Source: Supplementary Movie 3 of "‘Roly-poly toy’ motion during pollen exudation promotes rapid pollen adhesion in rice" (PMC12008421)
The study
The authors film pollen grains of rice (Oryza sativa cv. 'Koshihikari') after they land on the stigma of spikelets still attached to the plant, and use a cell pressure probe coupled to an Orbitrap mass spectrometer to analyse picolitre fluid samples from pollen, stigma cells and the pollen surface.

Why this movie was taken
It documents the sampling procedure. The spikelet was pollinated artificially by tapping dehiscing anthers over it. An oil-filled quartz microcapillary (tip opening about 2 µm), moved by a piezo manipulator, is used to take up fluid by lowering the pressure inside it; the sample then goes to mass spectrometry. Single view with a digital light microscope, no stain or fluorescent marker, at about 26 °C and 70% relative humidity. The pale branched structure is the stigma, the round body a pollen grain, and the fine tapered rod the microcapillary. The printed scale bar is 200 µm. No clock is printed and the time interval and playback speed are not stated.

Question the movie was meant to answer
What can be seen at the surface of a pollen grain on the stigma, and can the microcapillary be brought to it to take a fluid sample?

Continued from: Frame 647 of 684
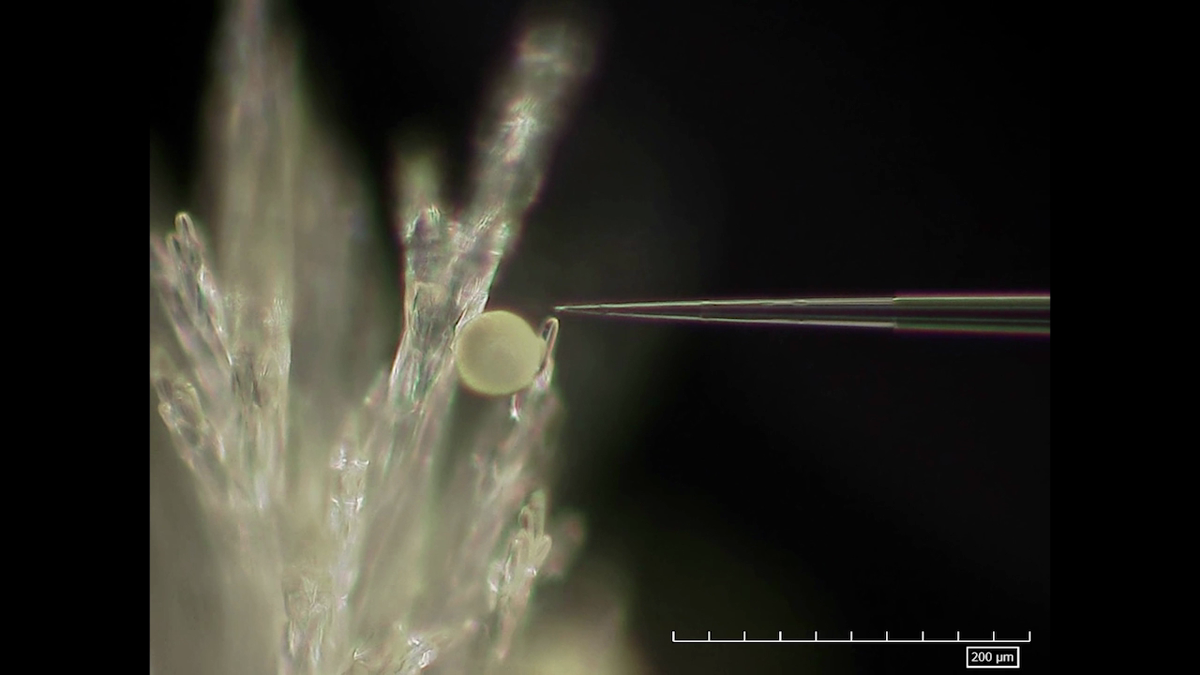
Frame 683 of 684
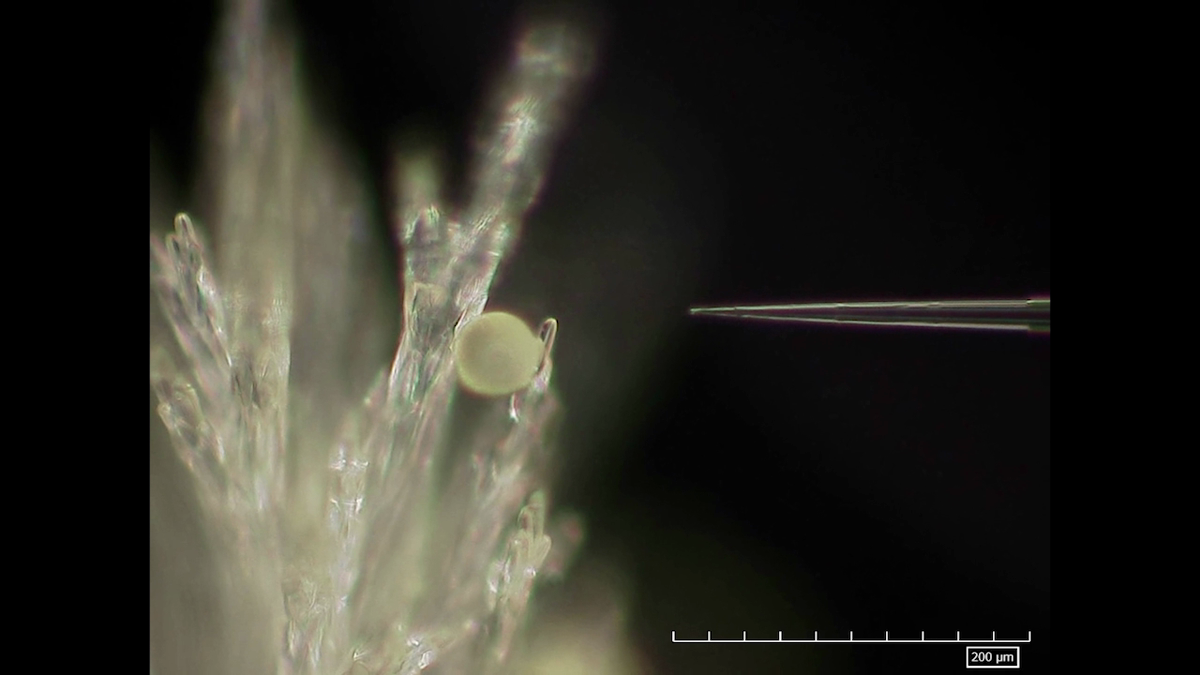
The stigma still holds the pollen grain after sampling, and the capillary carries its exudate away without further uptake. The tip retreats about 75 µm in uneven steps, to roughly 85 µm from the grain, and the meniscus and faint internal steps move equally. With the tip clear, the whole column can be seen and measures about 190 µm.

Grain and branch now move by less than about 1–2 µm, so the mechanical link is broken and the recoil has settled. The grain sits between its branch and a finger-like papilla on the other side, so this cradle, besides residual exudate, may help hold it.

The contact does not visibly refill, and the grain stays round at just under 50 µm without leakage, fitting surface sampling. No tube has emerged before filming ends, so whether losing exudate impairs hydration or germination remains untested here; the fluid's origin rests mainly on the authors' label, their other film and chemical analysis.

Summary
A rice pollen grain and its stigma branch are joined by a clear foot, which probably holds them together and may let water pass. No clock is given, so times are frame numbers. The foot is present at frame 1 and labelled by frame 27. Through frame 369 the grain stays turgid and about 49–50 µm across, and moves with its branch apart from a slow creep of about 2 µm, without clear swelling. The capillary, at first carrying beads of probably expelled oil, enters by frame 131 and reaches the grain's margin by about 419. The grain first gives way slightly near 445, and the tip settles into the angle between grain, foot and branch by 541. From about 549 to 611 most of the foot drains as the meniscus recedes to about 190 µm from the tip, so the foot is largely mobile fluid. The authors label it "Pollen Exudate" at 617. During withdrawal (637–647) the stigma is probably tugged, then recoils as a thin film gives way, yet the grain stays attached. By 683 the foot has not visibly refilled, and no tube has emerged.

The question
The movie answers this in large part. A clear, foot-like body is visible between grain and branch from frame 1, and the authors mark it by frame 27. The capillary can be brought to it: the tip settles beside the foot by 541, the foot drains by 611, the filled column is labelled at 617, and the tip leaves with its column by 683. The grain does not leak or collapse, which favours surface sampling. These images cannot separate pollen from stigma fluid, and how this foot formed was not filmed. The authors' Supplementary Movie 1 helps: clear droplets swell on the free face of captured grains, away from the stigma, and a foot-like structure is labelled later. That favours pollen as a source, though it does not exclude a stigma contribution.

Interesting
1. The grain stays attached after losing most of its foot and after a real tug (637–647), in which branches moved about 8–9 µm but the stigma base only about 5 µm. Earlier sways moved both equally. Residual coat, direct wall contact or cradling by a papilla could hold it. I am fairly sure of the retention, not the cause. Pull-off forces before and after sampling, on isolated branches, would test this.

2. The grain's measured diameter rises slowly from about 48.3 µm (1–25) to 49.4 µm (391–541), then falls to about 47.7 µm by 619–629 and stays there. The fall could mean roughly 10% volume loss, or only a lost fluid coat, tilt or focus, because the grain's edge also softens. Confidence is low. Focus-stacked measurements with unsampled controls, plus turgor readings, would decide.

3. The foot does not visibly refill from 617 to 683, suggesting a one-time release rather than steady secretion. Confidence is moderate to low, since elapsed time is unknown. Longer timed filming, with tracer loaded separately into pollen or stigma, would test replenishment, source and effects on germination.

